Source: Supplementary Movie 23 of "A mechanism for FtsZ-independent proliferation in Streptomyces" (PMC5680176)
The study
The authors delete the cell-division gene ftsZ in Streptomyces venezuelae, a bacterium that grows as branching hyphae from their tips, and use time-lapse microscopy to study how the mutant responds to mechanical or enzymatic cell damage.

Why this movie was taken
It belongs to a group of lysozyme-pulsing experiments on the ΔftsZ mutant. Its own description was not available, so strain and treatment are inferred from the text and neighbouring movies. Mycelial fragments are grown in a CellASIC ONIX microfluidic chamber in TSB medium at about 32 °C. Four 20-min lysozyme pulses (two at 10, then two at 100 µg/ml, 10 psi) alternate with lysozyme-free medium (2 psi). Lysozyme attacks the cell wall. Single greyscale panel, apparently phase contrast, no fluorescent marker; in this method intact hyphae look dark and lysed ones pale. Images probably every 5 min (stated for a sister movie); 152 frames. No clock or scale bar visible. The paper does not identify the dark squares.

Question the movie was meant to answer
What happens to the mutant hyphae, and where, during and after the lysozyme pulses?

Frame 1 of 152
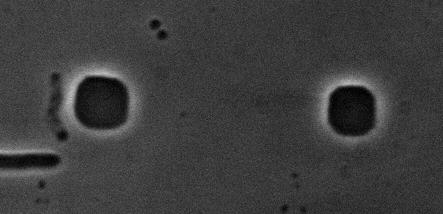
A hypha of *Streptomyces venezuelae*, presumably the ΔftsZ mutant, reaches into view from the left and ends in a smooth, rounded tip. It is evenly dark along its visible length, so it is intact and full of dense cytoplasm. Whether it is growing cannot be told from one frame.

In Streptomyces generally, the DivIVA-based polarisome directs new peptidoglycan to hyphal tips, while the older side wall is largely inert and holds in turgor. Wild-type hyphae also build occasional FtsZ-dependent cross-walls that divide the mycelium into compartments. Without FtsZ these do not form, so one cytoplasm might run through the whole branching network and drain through a single breach. That is not certain: in S. coelicolor, cross-membranes without detectable peptidoglycan occur even in an ftsZ null mutant (PMC4990651).

The lysozyme pulses test this by cutting the peptidoglycan glycan strands until the wall may no longer withstand turgor. The recovery periods then show whether any part survives and regrows. No damage is visible in this hypha, which probably has not yet met the enzyme.

The faint, granular strand near the tip lacks this density and could be a dead fragment or debris. The dark squares are probably chamber support posts, and the scattered dots cannot be identified.

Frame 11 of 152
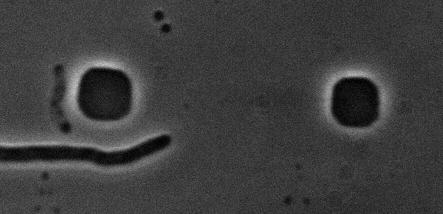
The hypha is alive and extending at its tip. Its leading end advances by about ten hyphal widths, close to one width per frame and slightly faster toward the end (about 50 min in total if frames are 5 min apart). The bend formed midway stays where it was laid down while the tip moves on, so new wall is added ahead of it; the hypha is not being pushed or sliding through the chamber. This fits polarisome-directed growth, with the older side wall keeping its shape.

The tip first veers away from the nearby post, then curves back. Probably the growth zone shifted off-axis, so one flank received more wall; unseen contact with the chamber could also deflect it.

The cytoplasm stays dense, with no pale stretch and no stall, so no lysozyme injury is evident. The movie cannot show whether a pulse has begun. The granular strand neither grows nor changes, consistent with dead material or debris.

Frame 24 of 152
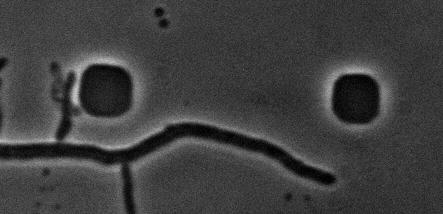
The hypha is now becoming a branched network, growing from several tips at once. Its main tip adds about fifteen hyphal widths, a little over one per frame and faster than in the first stretch, so the new tips have not slowed it.

One branch swells from the outer side of the fixed bend by frames 15-16, is a clear bud by frame 17, then elongates more slowly than the main tip at first. A second appears beside the older wall at frame 17 and extends past the post, displacing the granular strand, which supports the strand being inert. Its junction is hidden, probably by the phase halo. Further dark growth enters beside the older hypha, its origin unseen.

In Streptomyces, branches start where DivIVA gathers on the side wall, often from foci shed by the tip polarisome and favoured by outward bends (PMC3297577). That probably happened here, and it does not require FtsZ. Both branches are thinner than the parent.

Continued dense cytoplasm and growth show no lysozyme damage yet.

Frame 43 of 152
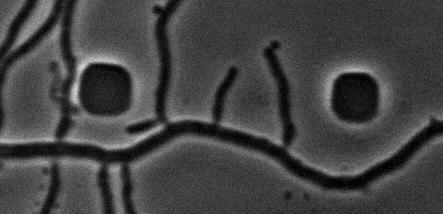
The mycelium is filling in from its sides: stretches of hypha that had stopped elongating now start new growing tips. The main tip curves upward at about one and a quarter hyphal widths per frame and leaves view by frame 33. Behind it, six branches arise on the visible trunk. One starts from the outer side of the second bend at frames 25-26, the others between frames 28 and 40, and another nub appears near the right edge by frame 43.

Several follow outward bends, as expected if DivIVA foci favour such wall. But they do not emerge strictly from oldest to youngest wall: one arises on the oldest visible stretch only after buds nearer the tip. Dormant foci or fresh DivIVA assembly could explain this. The branch from the second bend soon grows nearly as fast as the main tip, so the mycelium is probably well supplied with wall precursors.

That branch runs into the two dots at frames 34-35; one stays beside it and the other is displaced into the open. Neither grows, so they are loose particles, possibly ungerminated spores.

The trunk keeps its shape and dense cytoplasm, so no lysozyme damage is visible.

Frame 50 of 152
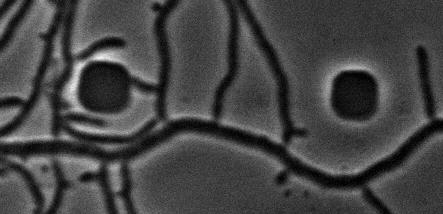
The mycelium has moved to second-order branching: lateral branches now carry growing tips of their own. On the side branches, three outgrowths head toward or around the left post, and short nubs appear on others by frames 47-48. The trunk also adds tips: one emerges from the outer side of its lowest bend at frame 44 and is past the view edge by frame 47, and another buds beneath the right-hand branch junction by frame 48. The nub near the right edge starts slowly, then reaches about one trunk width per frame. Established branches hold a similar pace, so the growing number of tips is probably not yet limited by wall precursors.

The far-left hypha bows sideways toward the granular strand while the trunk stays put. It is probably pushed by growth out of view or by the side branch meeting it, so this is bending, not tip extension.

Every hypha remains dense, so neither lysis nor growth arrest is visible.

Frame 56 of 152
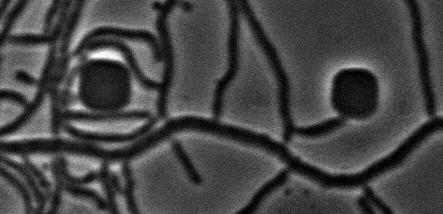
The crowded tips are now running into obstacles, and they respond by turning and continuing to grow. Beside the left post, the branch from the right-hand hypha turns along the post at frame 51, meets the opposing branch by frames 53-54, then doubles back beneath it. The opposing tip reaches the next hypha around frame 54 and bends down along it. Both bend on contact, which suggests that mechanical deflection of a soft growing apex is enough to steer them, though a shift of the polarisome could contribute. Neither tip visibly stalls or bursts, so their apical walls probably withstand the contact. At the other post, a branch from the base of the right central hypha crosses the gap and reaches the post's lower edge by frames 55-56.

Branching continues too. A tip appears beneath the trunk at its first upward arch at frame 52 and advances by nearly one trunk width per frame. It lies on the inner side of the bend, so outward curvature favours branch sites but is not required. By frame 56 a second hypha lies beside the branch at the lowest bend; it runs out of view, so where it began cannot be told.

All hyphae stay dense, with no lysozyme injury visible.

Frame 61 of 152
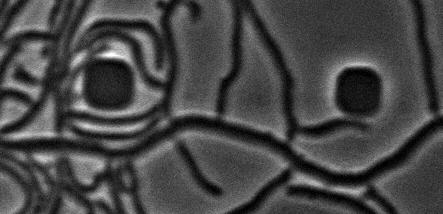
The mycelium slows its growth at several tips at once. The branch under the trunk's first arch advances about a branch width by frame 57, half that at frame 58, stands still through frames 59-60, then inches forward. The curled tip at the top also adds little, and the end below the right post barely emerges between frames 58 and 60. A tip below the trunk's lowest bend, growing in from out of view, turns and runs beside the trunk. It too drops to about half its pace at frame 60, to roughly a width per frame, but never stops.

Tips in open space and tips in the tangle slow together, which fits a change in the shared medium, perhaps a first weak lysozyme pulse, better than local crowding. If frames are 5 min apart, the slowest spell is about as long as one pulse, but no clock confirms this. No hypha has turned pale, so there is no lysis.

At the left post, the hypha beneath it bows away from frame 58 as its tip meets its neighbour, probably buckling under its own growth force.

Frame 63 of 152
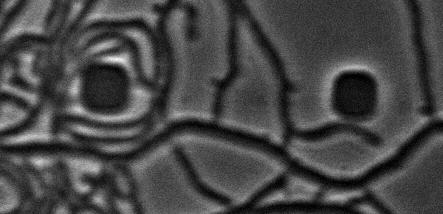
The tips that had slowed are elongating again, so their arrest was temporary and their growth machinery remained functional. The branch under the trunk's first arch regains roughly half a trunk width per frame, and the curled tip at the top lengthens downward, most clearly by frame 63. The end below the right post emerges farther and dense. Such different sites pausing and resuming together suits a brief first lysozyme exposure or a medium change better than local crowding, but the movie has no record of the pulses.

By frame 63, nubs mark three side walls: two bends on the central hyphae and the base of the far-right branch. They are probably new DivIVA-directed branch sites.

The tip below the trunk reaches the neighbouring branch at frame 62; its hypha then bows away from the trunk, probably because continued extension pushes against the contact.

The left-hand tangle loses contrast while the hyphae near the right post stay sharp. Crowding and overlap are the likely reason, so this is not evidence of lysis.

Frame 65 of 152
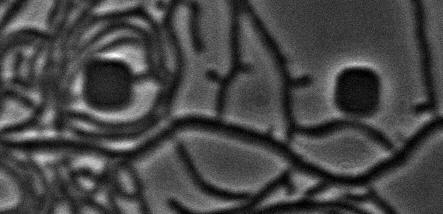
The mycelium is back to making new growing tips: the three side-wall nubs have become true branches, which supports their being new apical growth sites. The one facing the right post adds roughly half to three-quarters of a trunk width per frame, and the other two lengthen more slowly. By frame 65 another nub sits opposite the branch on the left central hypha, one has formed on the branch beneath the trunk, and a small one rises from the trunk's upper side just before the base of the right central hypha. Opposed outgrowths at one bend suggest that DivIVA can establish poles on both flanks. In other Streptomyces work, blocking wall synthesis triggers extra branching, so mild wall stress might contribute, but branching was already common before the pause.

The curled tip advances almost a width per frame. The branch below the right post reaches the trunk.

Around the left post, hyphae bow outward beyond the field shift, with a short hyphal segment bridging to the post. Probably growth against this obstacle is pushing them away.

No hypha has lysed.

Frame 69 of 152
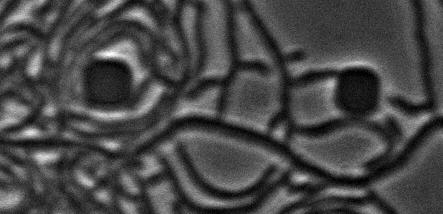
The mycelium keeps adding wall at many tips at once, and the young side branches now reach their neighbours. The branch facing the right post advances about three-quarters of a trunk width per frame and touches it by frames 68-69; another branch emerges higher on the same hypha from frame 67. The small nub on the trunk grows into a short branch that leans onto the base of that hypha by frame 69. On the left central hypha, both opposed branches elongate, so both flanks do hold working growth poles, and the left one turns downward on reaching the tangle.

Contact again redirects tips. The one below the right post folds back along the trunk, leaving a sharp bend. Beneath the trunk, two opposed branches slide past each other and curve upward.

Around the left post, the smooth outer arc becomes kinked where the bridging segment meets it, probably because continued elongation loads and buckles trapped hyphae. The small pale patch there looks like a gap enclosed by hyphae rather than lysed cytoplasm, though overlap makes this uncertain. Widespread growth argues against significant lysozyme injury so far.

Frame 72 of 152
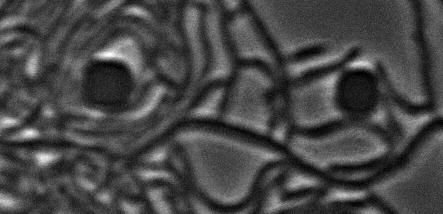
The mycelium is still extending vigorously, and its tips now use the right post as a guide rather than stopping at it. The branch that touched the post is deflected over its upper corner and points past it by frames 71-72. The branch from the far-right hypha reaches the opposite side at frame 70, then turns up along it. The higher side branch lengthens by about two trunk widths, and the folded-back tip continues along the trunk. These redirected apices therefore keep inserting wall after contact.

Beneath the trunk, the rounded inner hypha is pushed outward into a sharper V, closing the gap to its outer neighbour, while its far end becomes S-shaped. It probably buckles because it keeps lengthening while held at both ends.

The right-facing branch between the central hyphae reaches its neighbour at frame 70. The young trunk-born branch climbs along that same neighbour, and by frame 72 it stands away from it as a dark spot about halfway up.

The left tangle loses contrast, probably through crowding and overlap. No hypha pales abruptly, so lysis is still not evident.

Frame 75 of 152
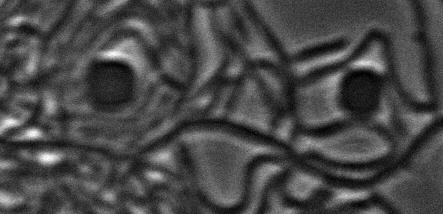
The mycelium is still growing, and that growth now pushes its own network out of shape. The two tips guided round the right post come together above it between frames 73 and 74, forming a continuous-looking arch. They probably abut or overlap, since the image cannot show whether their walls or cytoplasm have joined. The higher side branch lengthens by about half a trunk width per frame, and the folded-back tip advances faster along the trunk.

In the central hyphae, one strand bows toward its right-hand neighbour and closes the gap between them, most abruptly from frame 73 to 74. Pressure from the growing tangle probably drives this buckling; the trunk stays put, so medium flow moving everything is less likely. The bright crescent below the left post disappears as hyphae crowd in. Between the central hyphae, the trunk-born branch leans across the gap and by frame 74 spans it diagonally, from its base on the trunk to the left central hypha. Both tip growth and being pushed aside could have carried it there.

Beneath the trunk, the S-shaped limb steepens, and a short branch beside it curves into a near-loop.

No dense hypha turns abruptly pale, so there is still no visible lysis.

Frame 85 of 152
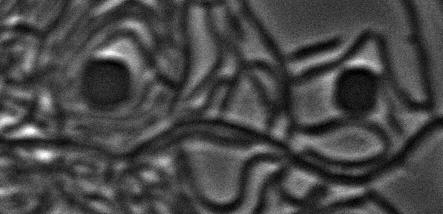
Most of the mycelium has stopped elongating, yet it has not lysed. Once the small field shift is allowed for, the higher side branch, the arch above the right post, the folded-back tip and the S-shaped limb keep the lengths and shapes they had at frames 75-77. The buckling stops too, which supports the idea that growth was driving it.

One hypha is a clear exception. From about frame 80 a tip comes from the left along the underside of the trunk's first arch and advances about one trunk width per frame. By frame 85 the trunk looks doubled here, but the moving front points to a second hypha rather than swelling.

A lysozyme pulse could explain the widespread arrest if damaged walls make apices halt before they burst; crowding alone fits less well, because the higher side branch stopped in open space. The running tip shows that medium and precursors still support growth, at least locally. Perhaps it was less exposed, or restarted sooner.

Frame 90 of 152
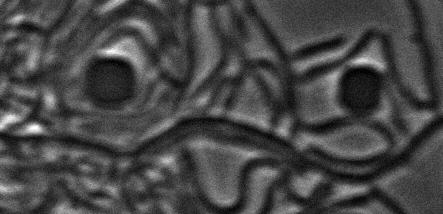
The mycelium remains split between arrested hyphae and a small, actively growing fraction, and it has not lysed. The running tip continues beneath the trunk at a little under one trunk width per frame. It squeezes between the trunk and the S-shaped limb by about frames 87-88, and by frame 90 dense material bulges into the small space beyond. Its pace barely changes in this narrow gap, which weakens crowding as the cause of the wider arrest.

The higher side branch and the hyphae around the right post keep their lengths once the field shift is allowed for. Their cytoplasm stays dense, so they are probably intact with apical wall synthesis halted.

The older, left part of the trunk is lifted slightly as the tangle beneath it rearranges and a bright gap closes. Growth there is probably pushing it, so the running tip may be one of several that restarted or escaped arrest in that region. Whether lysozyme caused the arrest remains unproven.

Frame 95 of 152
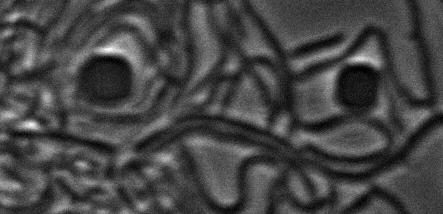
The mycelium is still mostly arrested and intact, and its one visible running tip now ends its run. The tip crosses the small space beyond the S-shaped limb at frame 91, reaches the near-loop by about frame 92 and divides it lengthwise by frames 94-95, where it makes no further clear advance. Confinement in the loop could have stopped it, or the same unknown cause that halted the other tips.

The trunk shows a possible but unproven injury. It is continuous through its first bend, below the left post, until frame 93, looks slightly weaker there at frame 94, and by frame 95 has a pale gap one or two hyphal widths long. A wall breach is one explanation, but this bend lies in a crowded tangle, so displacement or overlap could produce the same picture. Dense cytoplasm remains right up to both sides, which a freshly burst hypha without sealed barriers would not be expected to keep.

The doubled trunk resolves into two parallel lines, supporting two hyphae. The higher side branch and the hyphae around the right post remain dense and arrested, so there is no general lysis.

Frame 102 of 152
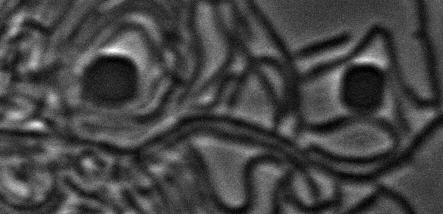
The mycelium remains mostly arrested but intact, and the trunk at its first bend, below the left post, proves unbroken. By frame 96 dense hypha runs through the bend again and stays continuous to frame 102. A burst hypha should stay pale, because a cut wall cannot rejoin and refill so fast, so the gap was brief displacement or overlap in the tangle, and it is no evidence of membrane sealing.

The trunk's older stretch below the left post does fade locally at frames 101-102, between two denser segments. That could be early cytoplasm loss, but crowding or defocus could equally cause it.

The higher side branch, the hyphae around the right post and the S-shaped limb keep their lengths and density, while the lower-left tangle still shifts slowly. If frames are 5 min apart, the arrest has lasted about two hours, far longer than one 20-min pulse, so slow recovery, repeated exposure or another growth limit must be considered.

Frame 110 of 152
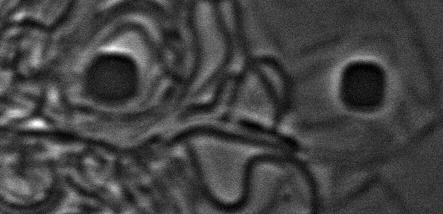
The mycelium now lyses on a large scale, unit by unit. At frame 107 the arch over the right post parts at its peak into its two limbs, so its tips had only abutted and not fused. By frame 108 the far-right hypha, its limb of the arch, the trunk beyond the first arch and the hyphae beneath it have all emptied, leaving faint outlines in place. The other limb, the higher side branch and the folded-back branch, all carried by the right central hypha, stay dense at frame 108 and are gone together at frame 109.

Each family emptying between two frames suggests one shared cytoplasm per family, with lysozyme, perhaps a stronger pulse, the likely cause. The one-frame lag suggests that something separates the right central hypha from the trunk it grew from. FtsZ cross-walls cannot explain this if the strain is ΔftsZ; pre-existing membrane barriers or rapid resealing could.

Loss also stops abruptly where the paired hyphae meet the emptied trunk, at a sharp dense edge that persists through frame 110. The upper of the pair looks broken into dense segments, by partial emptying or by displacement. The S-shaped limb stays dense, and a dark arc stands out beside it as its neighbours empty. The trunk's older stretch, faded at frame 102, is largely dense again by frame 107, so that was probably defocus or displacement.

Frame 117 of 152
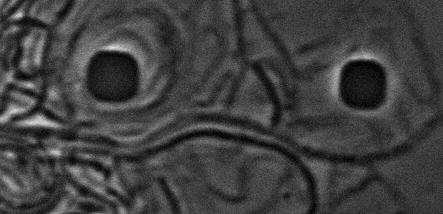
A second wave of lysis empties hyphae that survived the first, leaving isolated dense stretches. The S-shaped limb thins from frame 112 and is a pale outline by frames 114-115, when most hyphae between the posts and around the left one have also emptied. Such stepwise loss suggests that separately sealed regions fail one after another, probably through continuing lysozyme damage.

The arc beside the S-shaped limb stays dense and is continuous with the lower paired hypha from about frame 112. A short curved segment between the emptied central hyphae also persists. It is the side branch that budded from the trunk around frame 65, kept along essentially its whole length with abrupt ends. If its upper end is the branch's own tip, a single closure at its base would be enough to save it, by membrane barrier or resealing without FtsZ. The upper paired hypha is continuous again at frame 111, then pales partly by frame 117.

A dark line appears beneath the right post, roughly along the emptied trunk, between frames 113 and 115. It appears too quickly for the earlier tip growth; displacement or refocusing is likelier than regrowth, though refilling cannot be excluded.

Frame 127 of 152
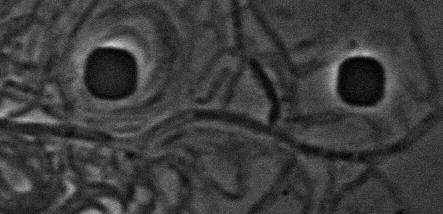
A third wave of lysis claims the longest dense hypha left. The large arc and its connected lower paired hypha are still dark at frame 118 and a faint outline at frame 119, and the straight segment beneath them empties at the same step. Such a long stretch emptying between two frames fits one shared cytoplasm draining through a breach, probably where lysozyme-weakened wall failed.

The loss again stops short of everything. A dark speck at the trunk's first bend and a short strip at the foot of the arch remain from the emptied pair, and the curved side branch between the central hyphae keeps its density, length and sharp ends. Membrane barriers or resealing without FtsZ could explain these, but none of them grows, so survival is unproven.

The dark line beneath the right post stays in place, joining the upper trunk, which makes a passing focus change less likely; its intermediate density could mean partial cytoplasm loss. The left tangle fades more gradually from about frame 122, probably as further hyphae empty, though defocus may contribute. No tip visibly restarts.

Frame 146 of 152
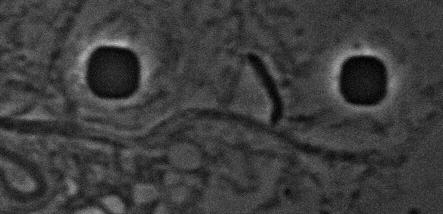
The emptied mycelium is now probably breaking down, while the surviving side branch endures and begins to enlarge. The pale outlines around both posts fade gradually, most clearly from about frame 137, and several become broken or granular. The loss is far slower than the earlier drainage, so lysozyme is probably dissolving the leftover walls and their contents dispersing. Defocus explains it poorly, because the surviving branch stays sharp.

That branch stays dense and, from about frame 130, slowly lengthens at both ends, by roughly a tenth by frame 146, while becoming slightly thicker. The change is steady but only a few per cent of the earlier tip speed. Wall synthesis may have resumed, or a lysozyme-loosened wall may be yielding to turgor; stretching would enlarge both length and width, as seen. Either way it still holds its contents, which strengthens the case for membrane closure without FtsZ.

The line along the upper trunk weakens, and its far right part disappears between frames 143 and 146. It never resumes tip growth, so refilling now seems unlikely; it was probably a wall retaining some residual material. The dark speck at the first bend is gone by frame 130. Rounded pale areas that appear below the trunk around frames 127-134 could be vesicles or spaces between collapsed hyphae.

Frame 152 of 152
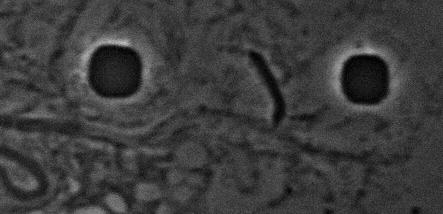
The emptied mycelium keeps losing its remaining structure, while the surviving side branch still holds its cytoplasm and is still slowly enlarging. The trace along the trunk's first arch fades steadily and is broken into faint pieces by frame 152, although its far-left stretch keeps intermediate density. This supports residual wall and contents slowly dispersing, rather than a hyphal compartment refilling.

The surviving branch stays uniformly dense and keeps lengthening slightly at both ends, reaching about 15% more than its length at frame 128, with no new branch. Its contents have outlasted the first emptied hyphae by about 40 frames, so it is probably closed at its base as well as at its tip. In S. coelicolor, cross-membranes occur even without FtsZ (PMC4990651); such a barrier could already have isolated it, or membrane could have resealed after damage. Phase contrast cannot distinguish these.

The movie thus supports local protection from lysis without FtsZ-dependent septa, if the strain is ΔftsZ. Recovery is suggested but not shown: slow lengthening could be renewed wall growth or turgor stretching a weakened wall, and no tip returns to its earlier pace before the movie ends.

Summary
*Streptomyces* grows by adding wall at hyphal tips, while older side walls hold their shape against turgor. Here one hypha extends (frames 1-11), its tip speeding up from about 0.9 to 1.3 hyphal widths per frame as it branches from its sides (frames 15-50) and becomes a crowded network. Tips turn on meeting posts or neighbours, and trapped hyphae buckle as they lengthen (frames 50-75). DivIVA foci probably set the new tips, but are not visible.

Tips across the field slow together at frames 58-61 and recover by 63. Around frames 75-77 most visible tips stop without lysing, though one keeps running until about 92-95. Lysis then comes in steps: the trunk and far-right hyphae empty at 108, the branches of the right central hypha at 109, many others by 115, and the large arc at 119. Empty outlines fade until 152, while one short side branch, born on the trunk around frame 65, stays dense and slowly lengthens by about 15% from frame 130.

If frames are 5 min apart, arrest begins about 6 h into the movie and major lysis near 9 h; it ends at 12.6 h.

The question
The movie answers this partly. Lysis is extensive, and takes whole connected families of hyphae rather than only tips (frames 108-119). It stops at sharp boundaries, first beside the emptied trunk (frame 110) and finally around the surviving side branch between the posts. A loop and part of the old trunk on the left also keep some density, but their state is unclear.

Local protection without FtsZ septa is therefore supported, if this is ΔftsZ. Pre-existing membrane barriers and resealing after damage cannot be separated. Without a clock, no event can be assigned to a pulse. The survivor's slow enlargement suggests it is alive, but turgor stretching a weakened wall is not excluded. In a sister movie (Supplementary Movie 22), dense hyphae left after similar lysis clearly resume tip growth.

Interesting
1. Tips stop about 30 frames before major lysis, and one escapes. Sister movie 24 shows the same order, arrest and then lysis about 35 frames later, so this is not a quirk of one field. Weak lysozyme may halt apical growth before walls fail, but nutrients or crowding could contribute. High confidence in the arrest, low to moderate in its cause. Test: log pulse times, include a lysozyme-free control, and image DivIVA-mCherry with a fluorescent D-amino acid.

2. Neighbouring families empty one frame apart, each between two frames, and the survivor is a nearly complete side branch that may have needed closure only at its base. Branch bases may therefore be sites of separation. Cross-membranes exist in an ftsZ null of S. coelicolor (PMC4990651), but the network could instead seal as it fails. Moderate confidence in separate units, low in the site. Test: membrane dye plus cytoplasmic GFP, with photobleaching before the pulses and laser cutting.

3. Blocked tips turn and keep growing, while trapped hyphae buckle. Soft apices may be steered by contact and still generate considerable force. High confidence in the turning, moderate in growth-driven buckling. Test: track DivIVA at tips meeting posts of known stiffness.

